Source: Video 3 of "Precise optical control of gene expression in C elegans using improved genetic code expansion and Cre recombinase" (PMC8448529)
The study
The authors build a light-activated Cre recombinase in Caenorhabditis elegans and use a 365 nm laser to switch on a gene in chosen single neurons. They apply it to PLML and PLMR, the left and right touch receptor neurons in the tail.

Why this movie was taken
It shows animals in which the laser was used to turn on Chrimson::mKate2, a red-light-gated channel, in both PLM neurons. They were then kept about 24 h with all-trans-retinal, the cofactor. A small cohort moves freely on an agar plate inside a copper ring (inner diameter 17 mm), recorded with a WormLab tracking system. The view is a single greyscale panel with worms dark on a light background; no fluorescence is shown. The whole plate is lit with 617 nm light. In the repeated-stimulus assay, pulses last 1 s, every 30 s, at 74 mW/cm2; the caption does not say whether this clip uses that protocol. No clock or scale bar is visible in the first and last frames.

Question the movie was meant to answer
Does the worms' movement change when the light is delivered, and if so, how?

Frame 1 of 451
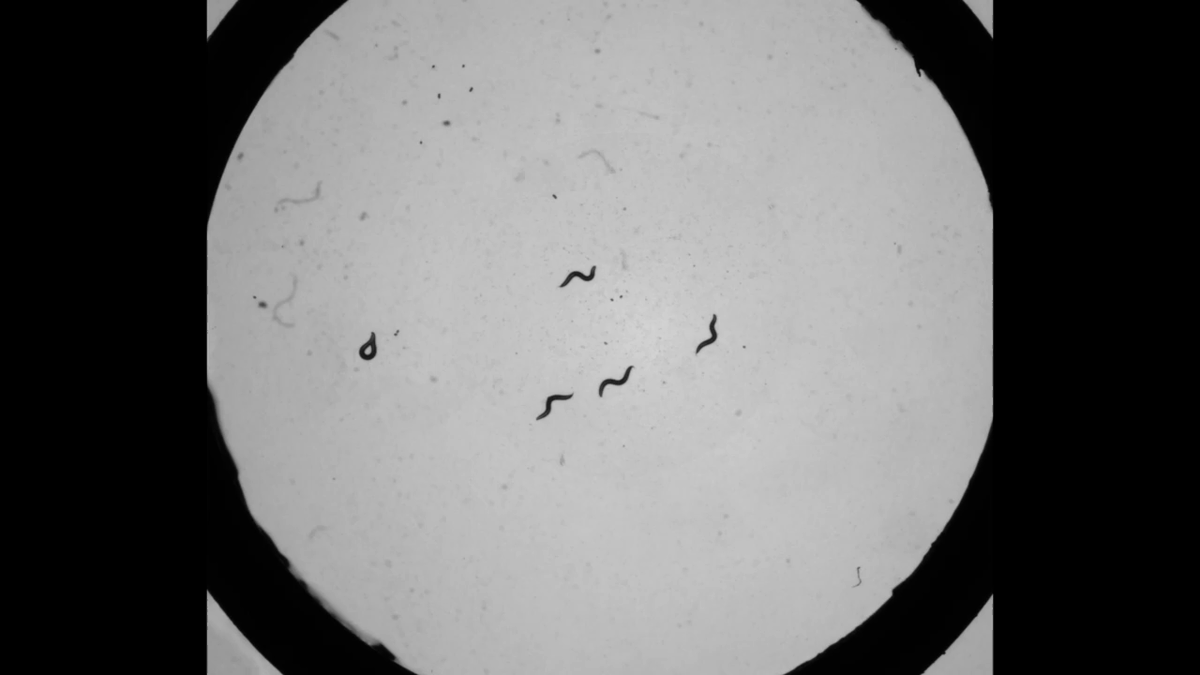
Five worms share this arena, and each crawls by passing dorsoventral bends along its body as motor neurons alternately contract the muscles on opposite sides. Command interneurons select the direction: AVB and PVC promote forward crawling, while AVA, AVD and AVE promote reversal. PLML and PLMR normally sense gentle touch to the tail through MEC-4 channels; from other work, they are known to excite the forward circuit, partly through gap junctions with PVC, and to inhibit the reversal circuit, so a worm touched behind runs forward.

Here Chrimson should bypass touch: with retinal bound, it opens under 617 nm light and depolarises PLM directly. If the two neurons are sufficient to drive escape, worms should speed up forward, and any that are backing up should switch to forward.

For now the locomotor circuit looks intact. Four worms hold the S-shaped posture of ordinary crawling, while the fifth is folded into a closed loop with its two ends close together, probably an omega turn, the deep bend that reorients a worm, often after a reversal. A still cannot give speed or direction, and nothing here shows whether the light is on, so this is a posture reference, not yet a confirmed baseline.

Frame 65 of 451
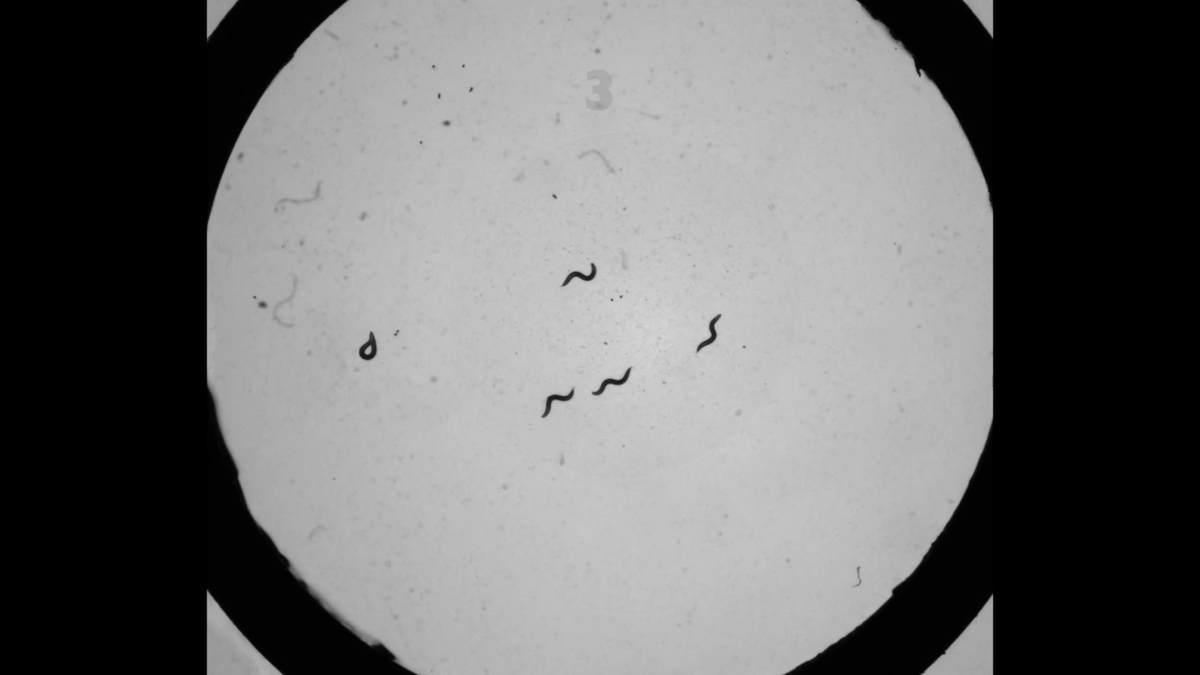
The worms are cruising slowly, with the locomotor circuit running on its own drive and no sign yet of an escape response. The four S-shaped animals slide along their bodies by only about a twentieth to a tenth of a body length, and their bends change gradually. One leading end curls into a hook and another swings sideways, probably as head and neck muscles start new bends.

The fine, pointed tail can be told from the blunter head in the lower pair, and it shows that they are not doing the same thing. The one nearer the ring is creeping backward, its tail pushing out toward its neighbour by about a tenth of a body length, so AVA and AVD are probably winning over AVB and PVC in this animal. Its neighbour backs very slightly and then creeps forward, toward it. No shared signal is setting direction.

The fifth worm keeps its closed loop almost unchanged while its free end flicks and straightens. That weakens my omega-turn reading, since such a turn should progress and open; it may be pausing in a coil.

A "3" has just appeared, probably starting a countdown to the light. If so, Chrimson is still closed, PLM is not being driven by light, and this slow, uncoordinated movement is the baseline.

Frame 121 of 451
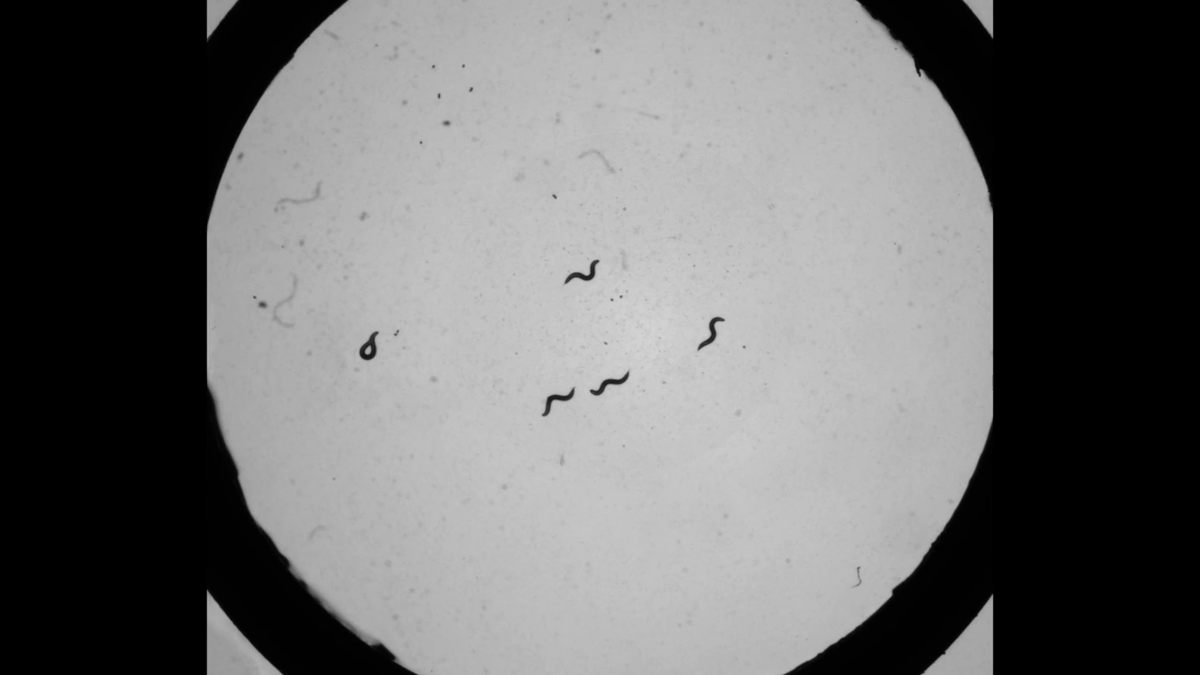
The worms are still crawling slowly on the circuit's own drive. The countdown reading now looks right, since the "3" gave way to a "2" that has also faded, so PLM is probably still unstimulated and this stretch extends the baseline. No worm moves more than about a tenth of its body length. If each digit lasts one second, that is only tens of micrometres per second, slow even for relaxed crawling and leaving ample room for a speed-up.

The worm that was backing stops its reversal partway through and then barely moves, so its command circuit has left the backward state on its own, before any light. Its neighbour creeps forward toward it.

The worm nearest the arena centre unfolds its hooked end and swings it outward while both ends edge the same way. The worm at the far side instead bends its leading tip over as its other end follows. Both fit forward creeping with head and neck muscles alternating sides, each on its own rhythm.

The looped worm now pushes one end out past its body, so it is not simply paused, as I suggested; a slow turn is possible again.

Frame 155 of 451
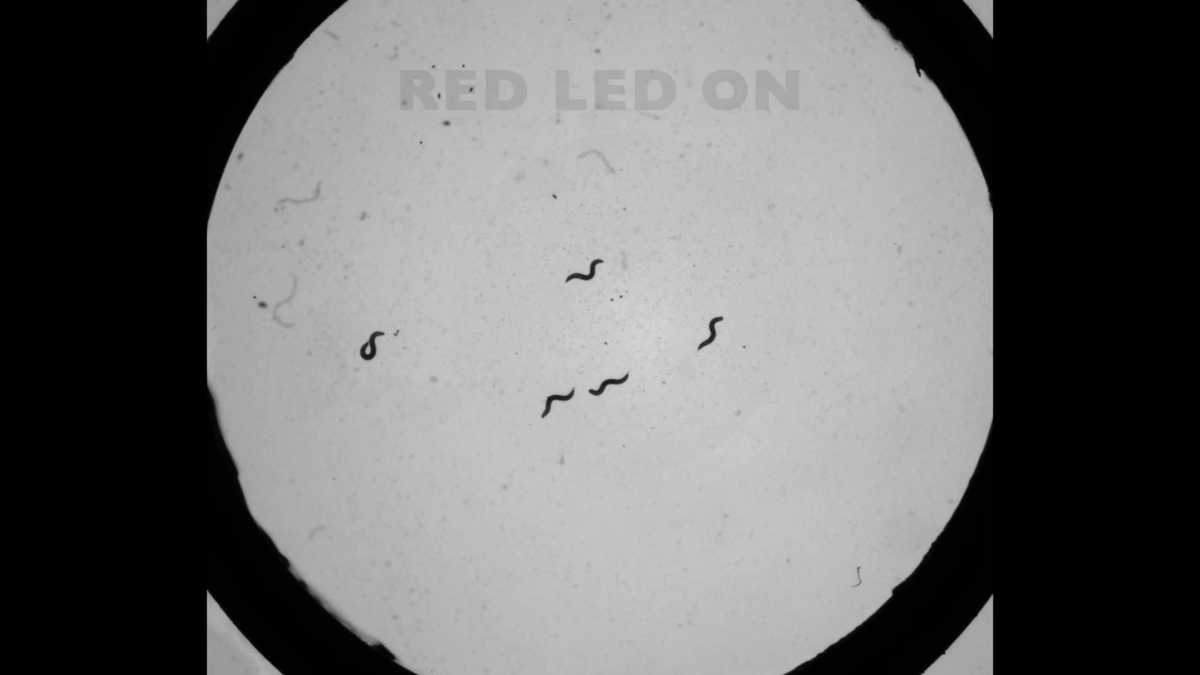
The locomotor circuit is still at its slow baseline as the stimulus arrives. The countdown reached "1" and "RED LED ON" is now fading in, which confirms the earlier stretch as pre-stimulus, though the caption's fade does not fix the exact moment of light onset. Chrimson opens within milliseconds in other preparations, but PLM's depolarisation must still pass through the command interneurons to motor neurons and muscle. The absence of an escape so far therefore says little about whether PLM is driving it.

The central worm creeps less than a tenth of a body length toward its hooked end, probably its head, while its trailing end follows. The far-side worm and the lower pair barely shift, so the cohort has shown no shared change in speed or direction.

The looped worm extends its free end further and bends the tip over, while the rest of its body stays coiled. This gradual progress began before the caption, so it is probably a spontaneous slow turn, not a response to light.

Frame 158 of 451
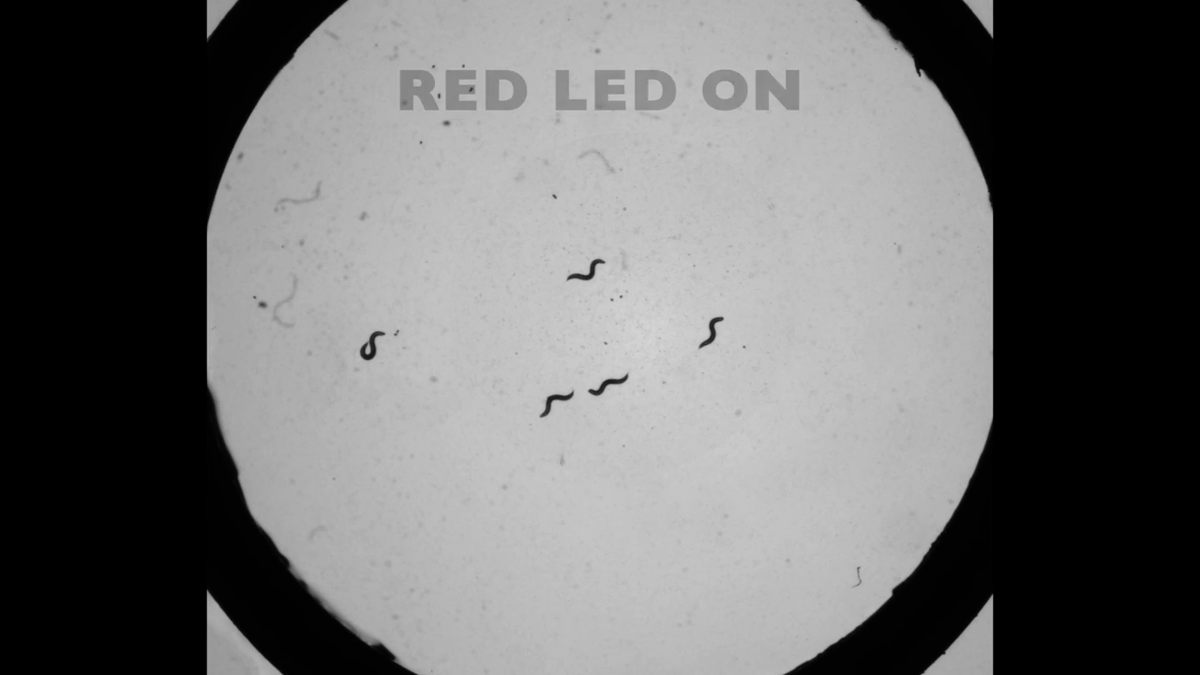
The cohort may be taking the first step of a forward escape. With the LED caption strengthening, three worms slide along their own body axes almost together, after hardly moving just before. The central worm advances by a few percent of a body length toward its hooked end, probably its head, while the far-side worm draws its trailing tip up behind its curved end. One of the lower pair moves away from its neighbour, which barely shifts. The posture is kept as each worm moves, as expected when the bending wave travels along the whole body and not just the head swings.

Near-simultaneous movement along different headings fits a shared drive onto each worm's own forward circuit: PLM depolarised by Chrimson, probably acting through PVC and AVB. The shift is a single small step, however, so a sustained speed-up is not yet shown.

The coiled worm scarcely changes. Its folded posture may delay any visible escape, or PLM may not be driving it effectively.

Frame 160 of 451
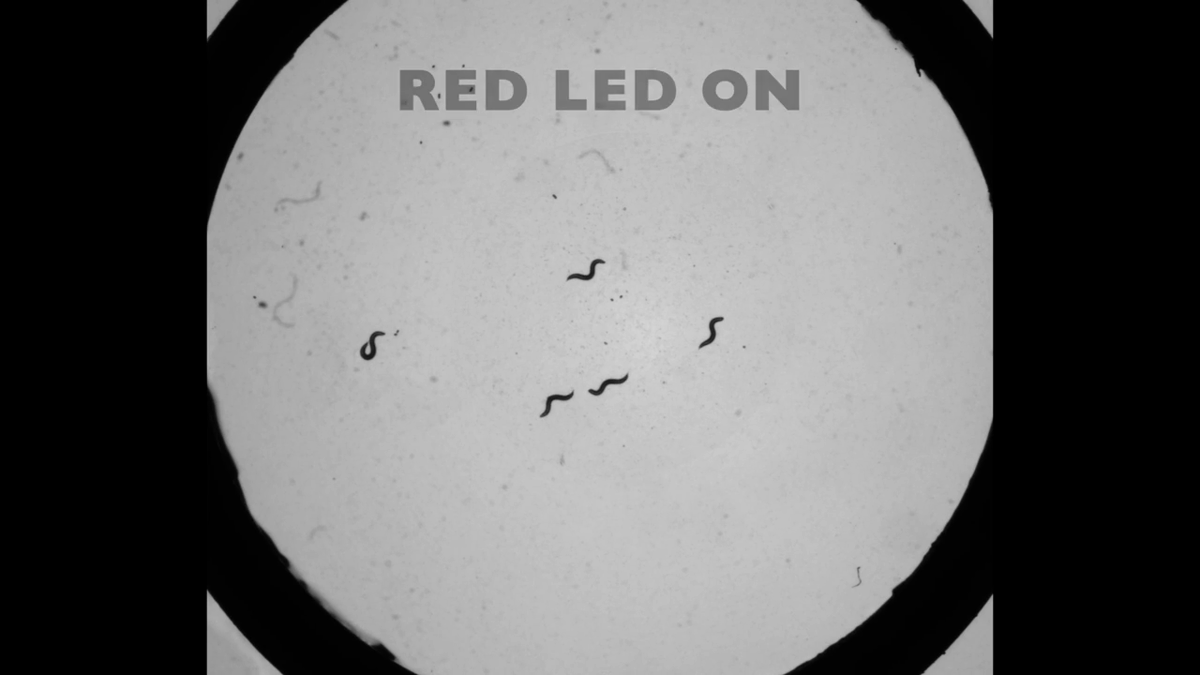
The worms show no new movement here. All five hold their positions and bends while the LED caption strengthens. Five animals with independent rhythms are unlikely to freeze every bend at the same instant, and small shared steps separated by identical holds also ran through the baseline. This is therefore a gap between camera refreshes, not a pause in the motor circuit, and it says nothing about whether forward drive is being sustained.

The same refresh explains why the last step looked synchronous, so the shared instant is not itself evidence of a common drive from PLM. The size of that step still is: the three worms each gained 3 to 4% of a body length in one refresh, whereas at baseline they rarely covered a third of that. Chrimson may already be depolarising PLM, and the next refreshes should show whether each worm keeps gaining ground along its own heading while its bends travel from head to tail. The coiled worm has not yet shown a comparable response.

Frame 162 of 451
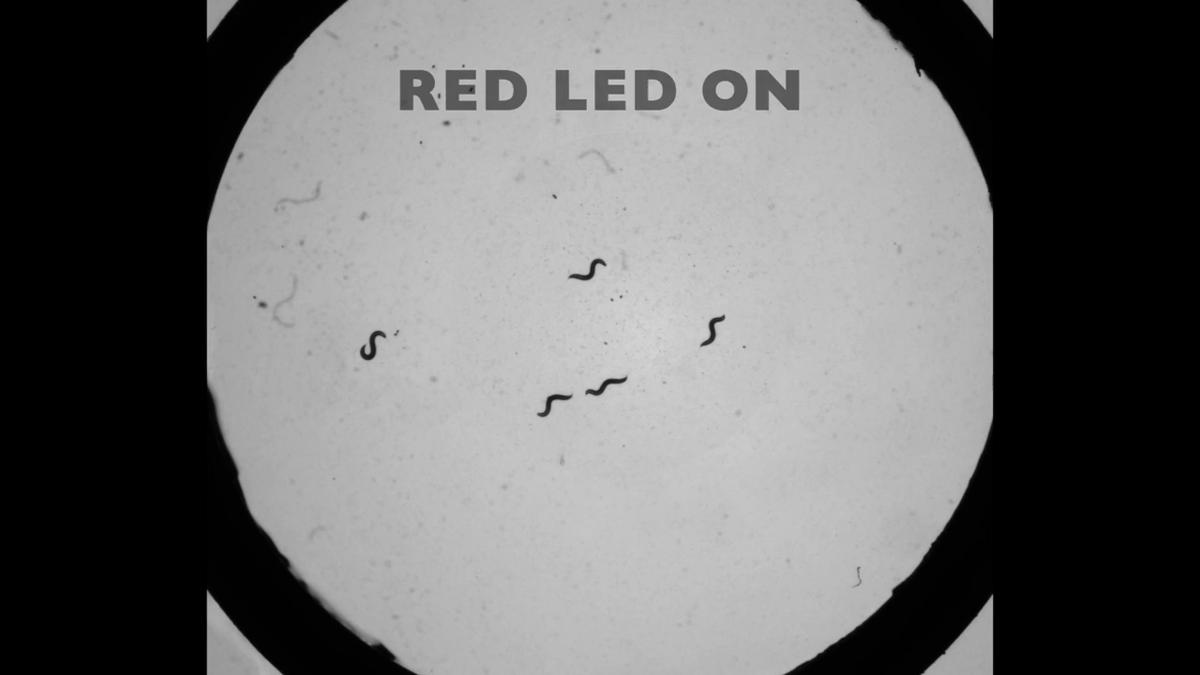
The cohort now looks like it is in a forward escape, as expected if PLM is driving PVC and AVB. The four open-bodied worms each advance another 4 to 5% of a body length, and those that stepped as the caption strengthened continue the same way: the central worm toward its hooked end, the far-side worm along its curved end. Both neighbours now travel, one away and the other following it. Where the finer end, the tail, can be told apart, it trails. If each digit lasted a second, these worms are moving at roughly 0.3 to 0.4 mm/s, several times faster than baseline, when a similar distance took a second or more.

The coiled worm's tail slips clear of its flank and the loop parts into an open S, as its body slides headward by about a twentieth of its length, as far as the others move. It had been uncoiling slowly before the light, so the turn itself is probably spontaneous, but this larger slide fits forward drive now pulling the body along.

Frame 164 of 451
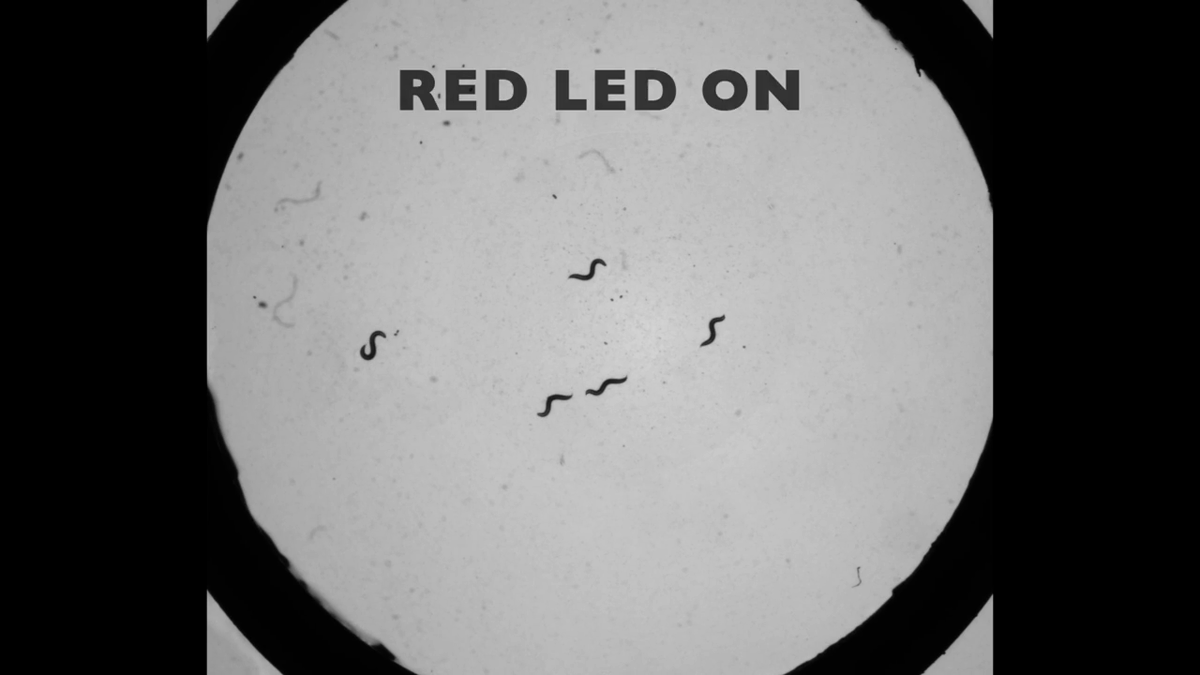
The escape shows no visible progress over this interval. All five worms, including the one that has just opened from its coil, keep the same position and bends while only the LED caption strengthens. This is another gap between camera refreshes and not the forward circuit shutting off, as the alternation of shared step and shared hold shows.

This stretch therefore neither strengthens nor weakens the case for PLM driving PVC and AVB. The escape so far rests on two displacements in most animals, and on one in the formerly coiled worm and the follower. If Chrimson is holding PLM depolarised, the next refresh should show each worm farther along the same heading, with its bends still travelling toward the tail.

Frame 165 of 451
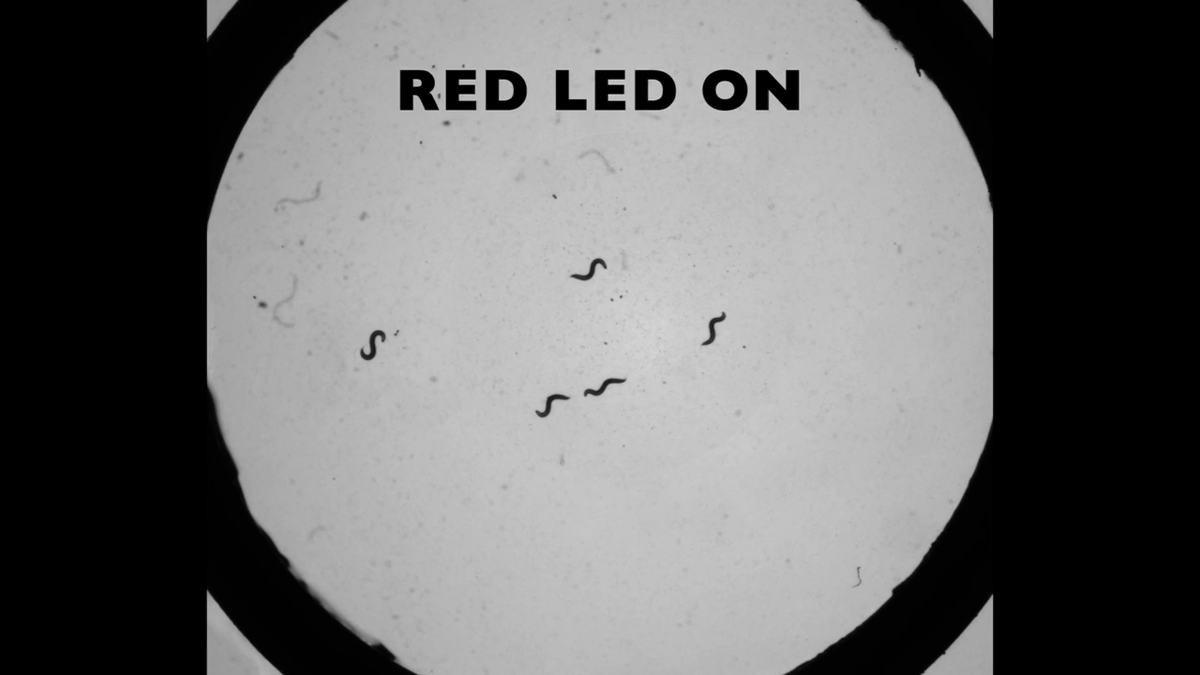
The escape is continuing, as expected if Chrimson is keeping PLM depolarised and the forward circuit driven. After the shared hold, the four open-bodied worms each gain roughly another twentieth of a body length along the heading they already had. The central worm draws its trailing tip in behind its hooked end, and the far-side worm advances while bending its leading tip further, probably head muscles starting the next bend. The lower pair still travel the same way, with the follower's tail at the rear.

The formerly coiled worm moves at least as far as the others, about 6 to 7% of its length. Its tail is drawn along the curve the loop had left while its front end curls over into a new bend. Sliding along its own track is crawling and not just the unfolding of a turn, so this worm has joined the run.

This supports a camera-refresh gap over a loss of forward drive. Directed advance over three such steps makes a speed-up above baseline more convincing. Without a retinal-free comparison here, a response to light or warming that bypasses PLM remains possible.

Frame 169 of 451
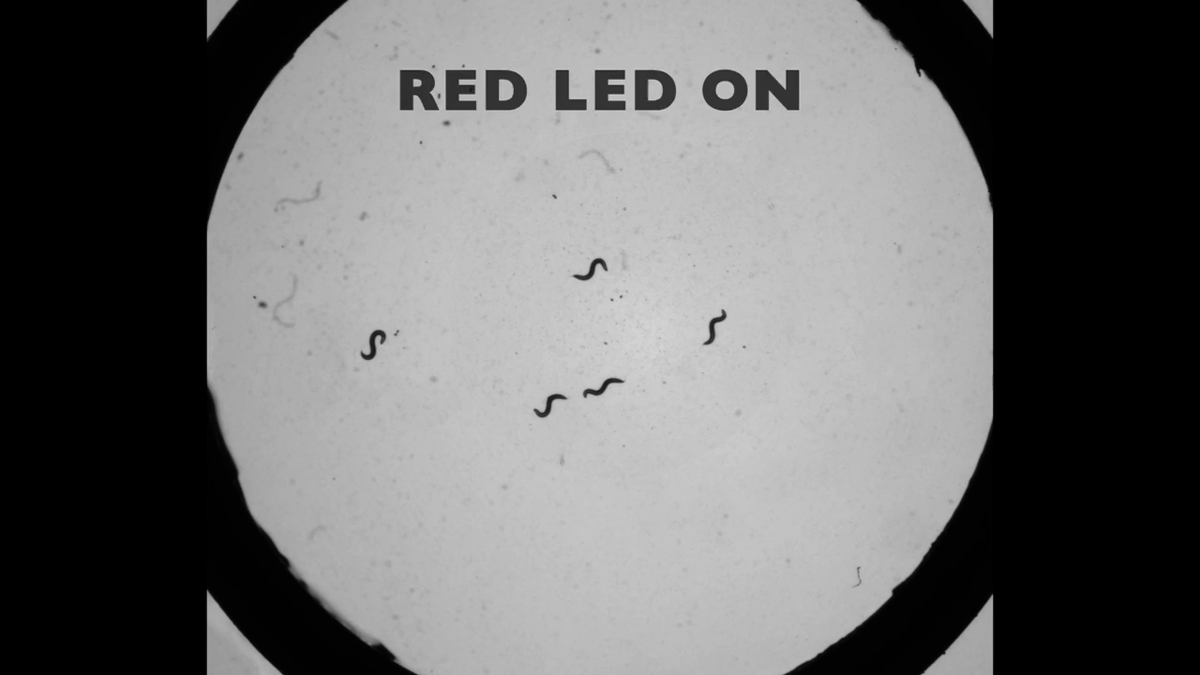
The escape is still running, with forward drive probably holding close to the level of the last few steps. Each of the four open-bodied worms gains another few percent of a body length on its existing heading. The central worm draws its tail end in as its hooked end inches forward, and the far-side worm slides along its own curve. The lower pair keep travelling the same way, with the follower's finer end still trailing. None reverses, as expected if PLM excites PVC and AVB while suppressing AVA and AVD. At baseline a similar gain took many times longer, so the speed-up now rests on four consecutive steps.

The formerly coiled worm also advances by about a twentieth of its length, its front bend deepening as its tail slides round the last of the old loop, so forward drive is acting in all five animals. The LED caption is starting to fade, but this does not show that the light is off, so whether the run outlasts PLM stimulation remains open.

